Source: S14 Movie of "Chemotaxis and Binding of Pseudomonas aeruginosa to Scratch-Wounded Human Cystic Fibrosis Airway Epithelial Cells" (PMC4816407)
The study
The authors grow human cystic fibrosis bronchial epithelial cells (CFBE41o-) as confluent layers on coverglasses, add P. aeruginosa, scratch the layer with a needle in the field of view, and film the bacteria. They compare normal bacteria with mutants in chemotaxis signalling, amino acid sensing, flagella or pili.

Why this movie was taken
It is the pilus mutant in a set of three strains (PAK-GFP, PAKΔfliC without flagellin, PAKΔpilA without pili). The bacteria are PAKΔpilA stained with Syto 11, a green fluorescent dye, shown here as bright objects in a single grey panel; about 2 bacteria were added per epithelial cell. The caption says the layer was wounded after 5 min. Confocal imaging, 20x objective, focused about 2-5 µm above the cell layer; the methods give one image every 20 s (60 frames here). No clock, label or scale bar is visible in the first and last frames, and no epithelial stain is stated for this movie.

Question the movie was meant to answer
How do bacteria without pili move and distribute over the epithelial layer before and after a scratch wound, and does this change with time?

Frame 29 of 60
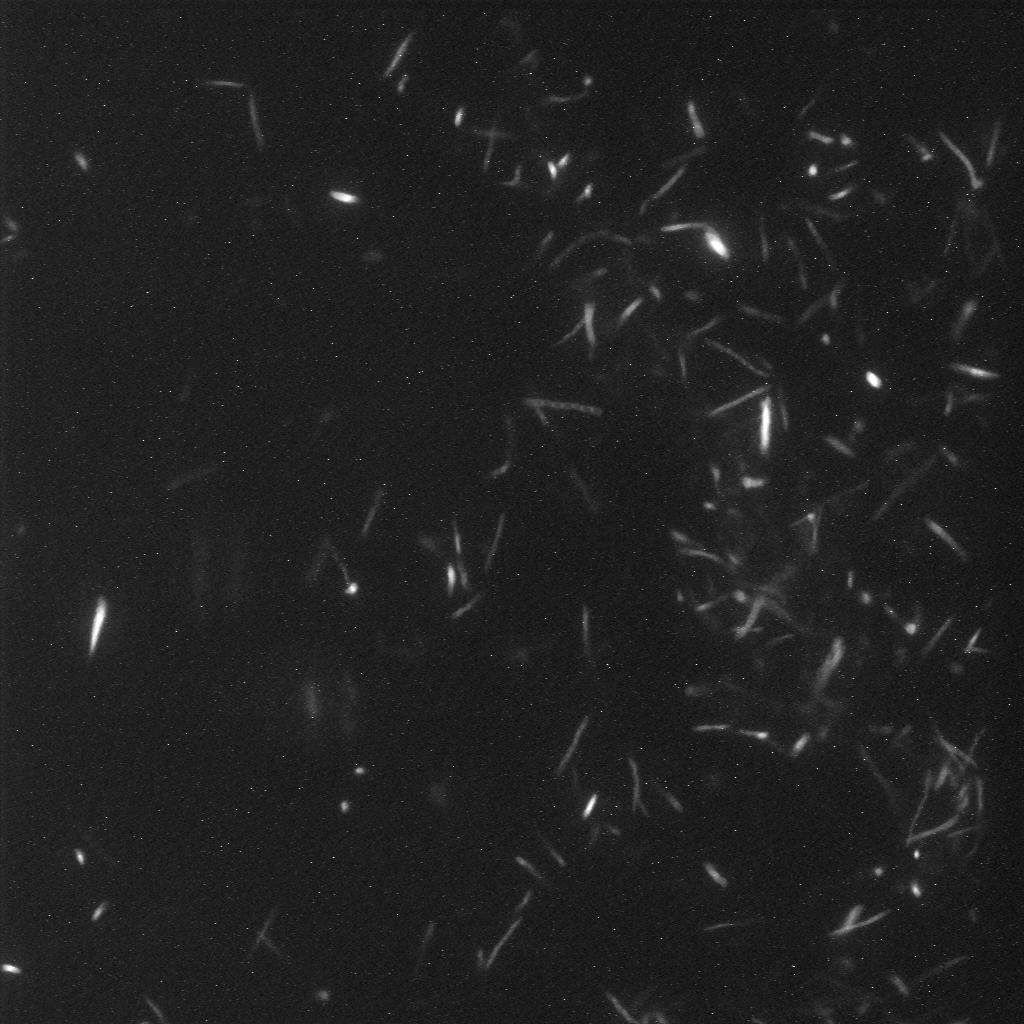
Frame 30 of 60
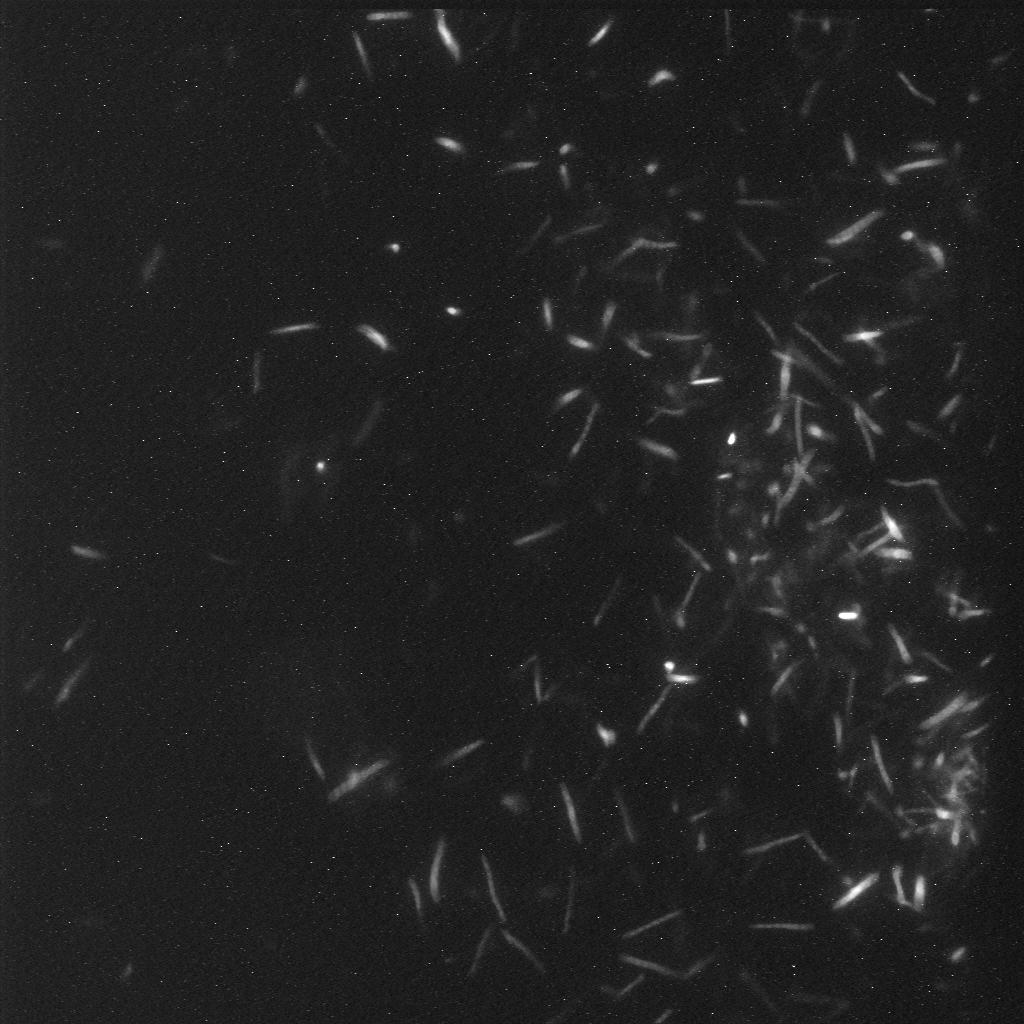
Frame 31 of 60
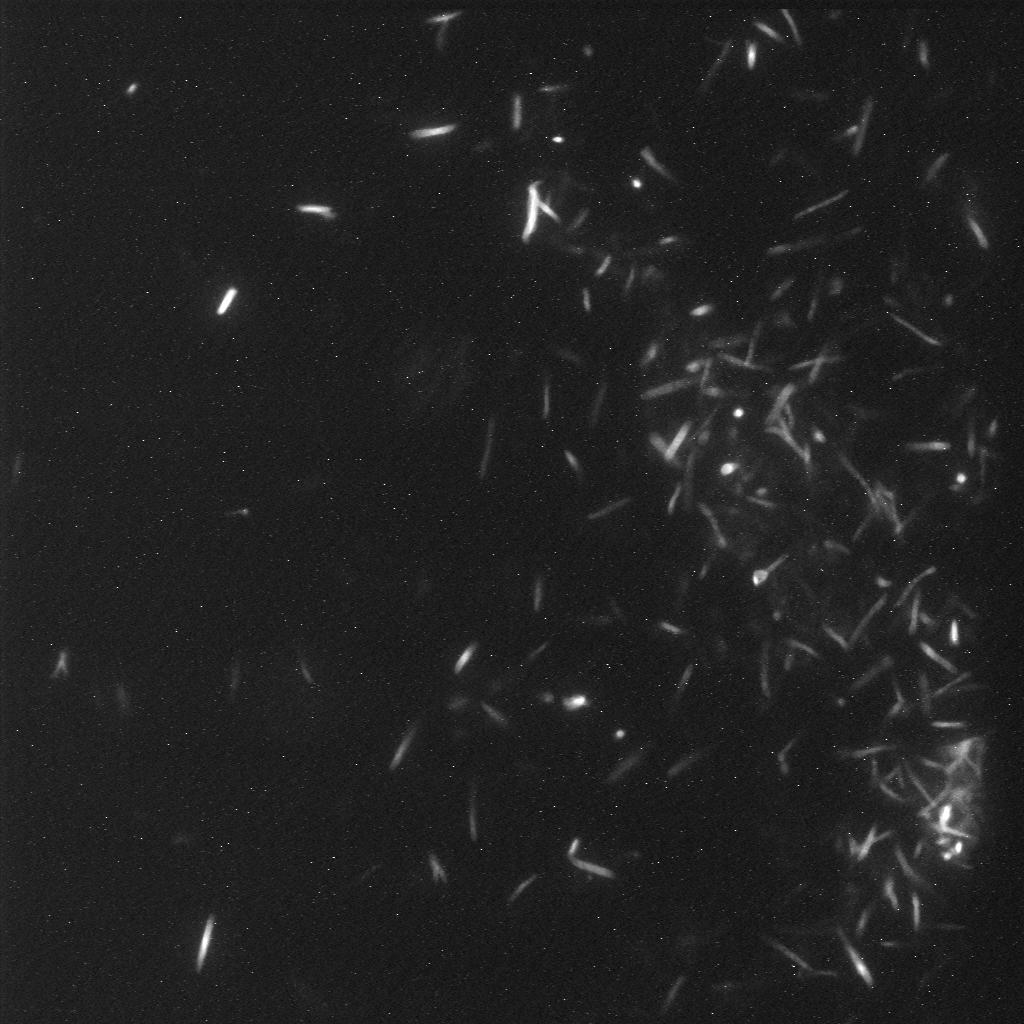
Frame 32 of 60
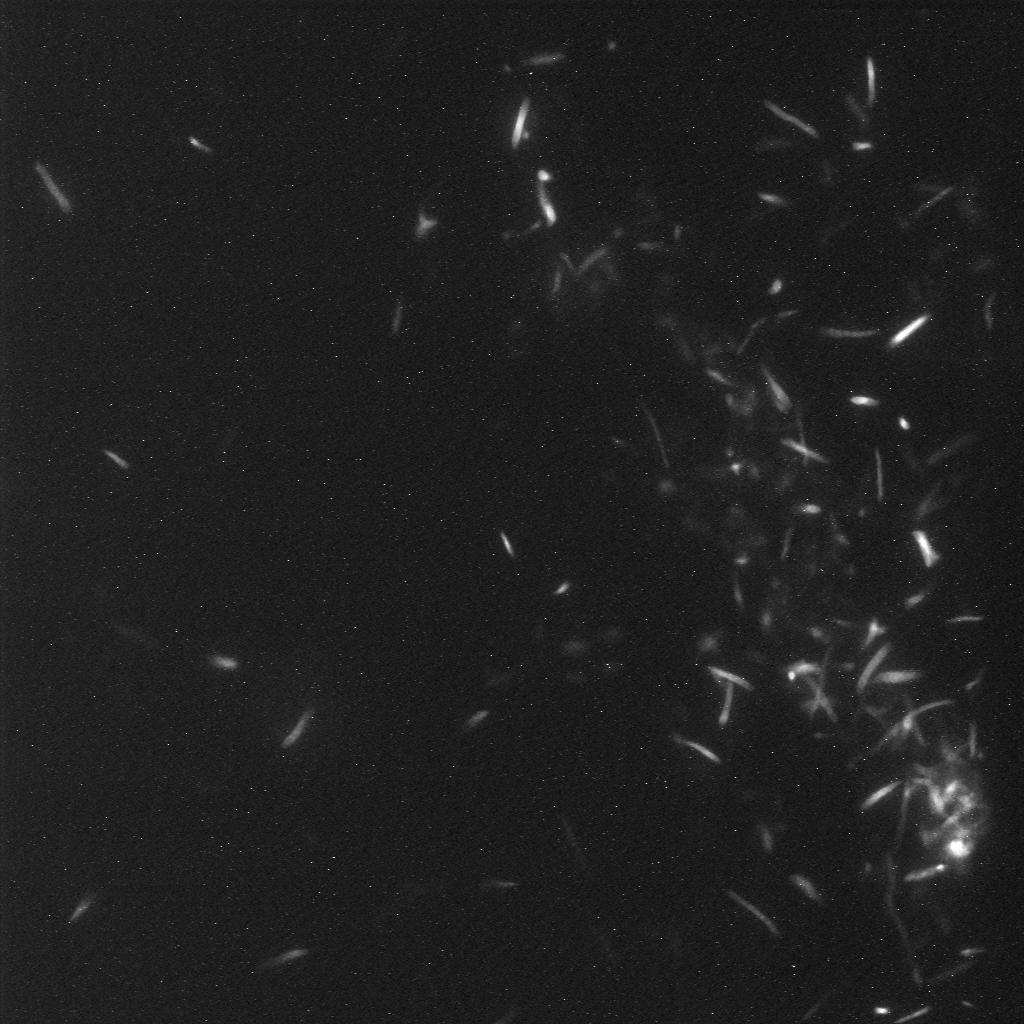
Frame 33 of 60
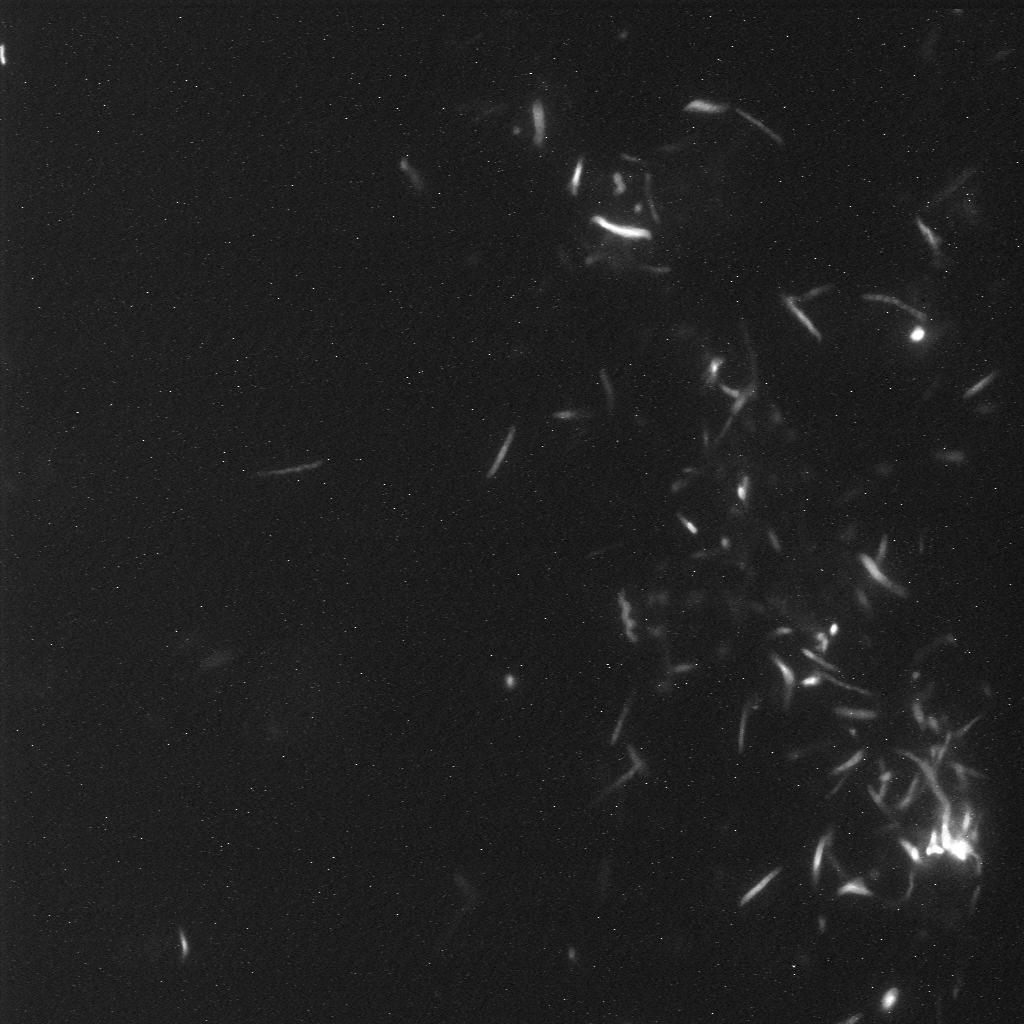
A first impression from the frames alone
The crowd passes through two states: a broad swarm of swimmers collapses while a compact, nearly immobile cluster forms at one focus. In frames 29-31 the pilus mutants form a wide crowd made almost entirely of motion streaks. By frames 34-37 most of that crowd has gone, but the edge hotspot has condensed into compact rods without streaks, with short tangled tracks just above it at frames 33 and 36. After frame 37 the tangle is largely absent, yet the compact cluster persists. Recruitment and retention therefore seem to be separate phases: chemotaxis probably brings swimmers in, then a subset stops at one site without pili. The other damaged-looking sites attract swimmers but do not stop them, so the hotspot may expose something special, such as basal matrix, mucus, released DNA or a crevice. This two-step behaviour is not stated in the background.

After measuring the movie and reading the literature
Some pilus-less bacteria stop at one wound spot
After a scratch wound, bacteria lacking pili crowd in and mostly leave within about two minutes, but in the one movie available some stop for up to several minutes at a single cell-sized spot, in a pile that slowly melts away and that the paper's example measuring circle misses.

First, the limits. There is one pilus-mutant movie, with one wound and one focus, and no test of what holds the bacteria: no host or DNA stain, z-stack, enzyme, wash or paralysed-flagellum mutant. Cause is therefore untested.

What is seen is a two-part response. After wounding, pilus-less Pseudomonas fill the right side. Outside the hotspot the bright area falls from 34,808 px at frame 29 to 9,542 at frame 35, about two minutes at 20 s per frame, while the hotspot hardly changes, 6,322 to 5,834 px, and compact rods replace tangled tracks.

The added test asked whether single bodies stay in place against chance. During the crowd they do not: 6 of 77 were found again one frame later, as chance predicts. Afterwards 86 of 233 were, against about 12% by chance. The middle patch gives 2 of 171 and the upper patch 2 of 161, though at a lower threshold 23 of 273 faint bodies in the upper patch were matched, so weak holding there is possible. Thirteen of 224 hotspot tracks lasted four frames or more, against 1 of 1,382 elsewhere.

This supports separate recruitment and holding phases, but 'nearly immobile' is too strong: most bodies were not in the same place 20 s later. Pixel overlap looked higher because the pile is dense and saturated. The cluster also exchanges members and has nearly gone by frame 60. Dye loss may contribute: two held rods dim slowly.

Wild type in S12 shows comparable holding at 3 of 3 foci, and S1 and S9 show focal crowding by eye. The flagellum-less S13 shows no swarm, but has few bacteria and its field changes at wounding.

The best reading is recruitment followed by weak pilus-independent attachment or trapping of a subset. The authors already propose the two steps for wild type and allow 'perhaps flagella', Fig 8D plots a few bound pilus mutants, and a pilA mutant is known to bind basolateral surface through flagella. PAKΔpilA aggregates are reduced, not abolished, on intact layers.

What is left as new is small. Fig 7C shows the cluster, but its measuring circle lies above it, so the Fig 7F trace misses the longest-held bacteria. The paper's claim of reduced late association still stands, as the hotspot dissolves too. That only this site holds bacteria could be a focus effect. The finding is a real lead and a new case of a known kind, not a new principle.

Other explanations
1. Trapping in a crevice, debris or DNA without specific adhesion: fits a single shifting, dissolving site; no test available. 0.35.
2. Focus: other held bacteria lie below the plane and a raised piece of tissue shows only these. Faint bodies in the upper patch at low threshold (23 of 273) and the dim outlines along the wound make this plausible for the 'only one site' claim. 0.3 for exclusivity; it does not explain the held rods away.
3. Swimmers seen end-on, or crowding alone: crowding matches chance in frames 29-33 (6 of 77), but not later (86 of 233). Unlikely as the whole cause, 0.1; slow local wriggling of the other bodies is not excluded at 20 s per frame.
4. Dye loss or bleaching explains the late decline: partly open. Swimmer brightness is steady (90th percentile 44, 36, 34) and one held rod stays at 193-223, but 2 of 13 held rods dim gradually, and for most others the site stays bright because neighbours fill it, so the moment of leaving is not resolved. Clear sudden loss was seen at 2 sites.
5. Stained host nucleus: unlikely, as separate rods are visible and change.

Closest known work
Nearest: PMC4816407 (source, opened): the same two-step model, with residual pilA binding plotted. Left as new: the timing and turnover at one focus that its circle misses.
PMC3320588 (opened): pilA mutant binds basolateral surface by flagella and heparan sulphate; fixed 2 h assay, no swarming or dwell times.
PMC4223071 (opened): PAKΔpilA aggregates of 10 or more reduced 90-95%, not abolished, on intact MDCK at 60 min; wild-type aggregates grow within minutes.
PMC5158079 (opened): swimming PAK recruited to local spots, mostly apoptotic cells; no pilA test in the passages read.
PMC6855561 and PMC4699652 (abstracts only): reversible flagellar attachment; extrusion sites as entry points.

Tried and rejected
Spliced or repeated frames: none (every frame differs by at least 4.4). Permanent sticking: rejected. 'Cluster as a whole nearly immobile': narrowed, since 63% of bodies are not found again next frame. Early statement that held rods mostly vanish suddenly: withdrawn; only 2 clear cases, 2 dim slowly, most unresolved. Low-threshold linking over three movies gave scattered long tracks in S14 and S13, probably fixed bright pixels or host objects; not used. Its hotspot tile still ranked first in S14 (11 tracks), but not by much (next 7). Phase-correlation drift gave an unstable 16.9, -10.8 px shift and was not relied on.

